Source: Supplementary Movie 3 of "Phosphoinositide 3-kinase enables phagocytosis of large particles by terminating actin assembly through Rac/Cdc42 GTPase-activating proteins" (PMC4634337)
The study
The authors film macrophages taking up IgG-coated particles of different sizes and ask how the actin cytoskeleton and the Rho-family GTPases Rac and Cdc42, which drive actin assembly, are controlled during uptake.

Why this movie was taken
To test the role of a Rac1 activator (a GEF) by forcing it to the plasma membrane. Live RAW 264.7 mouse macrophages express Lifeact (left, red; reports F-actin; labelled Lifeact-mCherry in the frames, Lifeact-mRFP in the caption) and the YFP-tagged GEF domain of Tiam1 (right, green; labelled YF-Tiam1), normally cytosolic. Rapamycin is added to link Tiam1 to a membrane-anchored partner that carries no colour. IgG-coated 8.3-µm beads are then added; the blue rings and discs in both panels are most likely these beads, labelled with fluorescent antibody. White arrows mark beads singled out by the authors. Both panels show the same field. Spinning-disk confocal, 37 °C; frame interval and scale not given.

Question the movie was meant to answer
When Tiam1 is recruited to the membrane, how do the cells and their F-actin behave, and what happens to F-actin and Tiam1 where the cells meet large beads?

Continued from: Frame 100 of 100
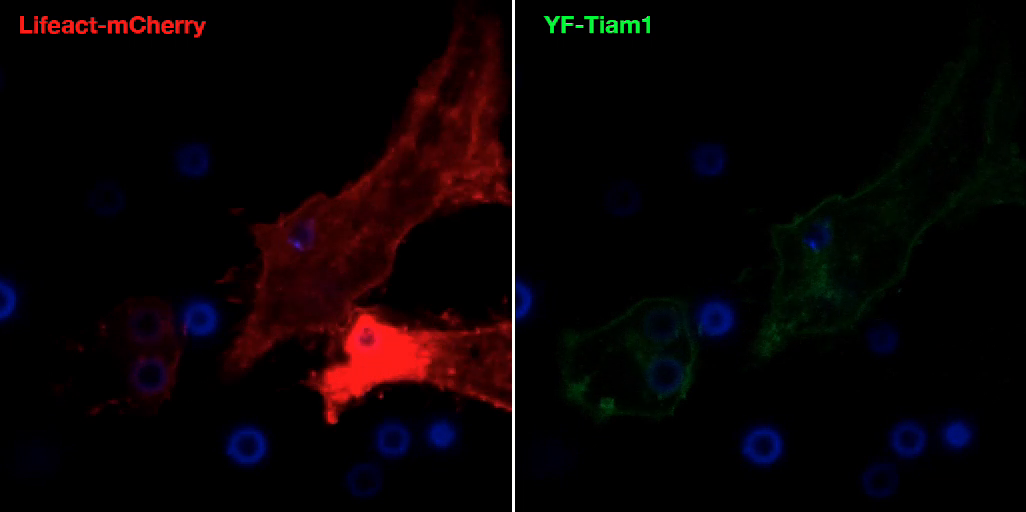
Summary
Macrophages engulf IgG particles when Fcγ receptors activate Rac and Cdc42, which drive branched actin outward around the target; large targets also require actin clearance from the cup base. Here, Tiam1 is cytosolic and F-actin forms a thin, spiky cortex in frames 1–36, of which 22–35 are a rapamycin title card without cells. By frame 37, rapamycin has moved Tiam1 to the plasma membrane and internal membranes. By frame 42, both Tiam1-expressing cells ruffle around their edges and the spindle cell's far end spreads into a broad lamella, probably through imposed Rac activation. Beads appear at frame 44. Actin gathers at the rounder cell's upper marked bead by 56, then clears from its base by 62–65; the lower bead follows (65–78), and both then lie within the cell's outline. The spindle cell caps its flank bead (65–80), then loses the cap as the bead appears to enter (82–91). The low-Tiam1 neighbour instead builds a thick, persistent collar (60–91) that merges into intense actin by frame 100. Frame intervals are unknown, so rates cannot be given.

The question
The movie answers this partly. The first half is fairly clear: Tiam1 relocates (frames 36–37), and ruffling and spreading follow (37–50), although the recording appears to have been paused and refocused, and there is no anchor-free or rapamycin-only control here. At large beads, F-actin accumulates transiently and then clears despite membrane-bound Tiam1: at the upper marked bead's base, Lifeact falls about fivefold between frames 56 and 65. Tiam1 falls there too, from about 80% to 40% of its bead-free membrane level, so partial local loss may help. But Tiam1 is not absent: faint rims surround both marked beads at frames 91–100, at roughly the level of the cell's bead-free membrane, with only a weak Lifeact halo. Keeping a Rac activator at the membrane is therefore not enough to hold actin at the cup. The base-first clearing resembles that in the study's untreated cell, and differs from its cell treated with a PI3K inhibitor, where a dense actin cup persists without advancing. Bleaching, focal shifts, unproven sealing and no Rac activity readout limit the conclusion.

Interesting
First, Tiam1 on internal puncta and rings (frames 37–65) is about three- to fivefold enriched over the surrounding cytoplasm, yet Lifeact there is at most about twofold enriched and often hardly at all. These membranes may lack Rac or its effectors. Confidence is moderate; organelle markers, a Rac-GTP biosensor and anchors restricted to particular membranes would test this.

Second, ruffling appears to decline away from beads too, between frames 45 and 100, although Tiam1 still outlines the cells. Cells may adapt through GAPs, or uptake may consume membrane and actin. Confidence is moderate for the decline, because focus and bleaching contribute, and low for the cause. Recording recruited cells with and without beads, with Rac activity and GAP knockdown, would separate these.

Third, the low-Tiam1 neighbour keeps a dense actin collar while the Tiam1-expressing cells clear theirs. Its centre clears, unlike the PI3K-inhibited cup, so it may be slow or stalled rather than unable to start, or extra Rac activation may even aid completion elsewhere. Confidence is low, with one neighbour and unknown height. Many cells imaged in three dimensions, scored against Tiam1 level with an outside-accessibility stain for sealing, would test it.

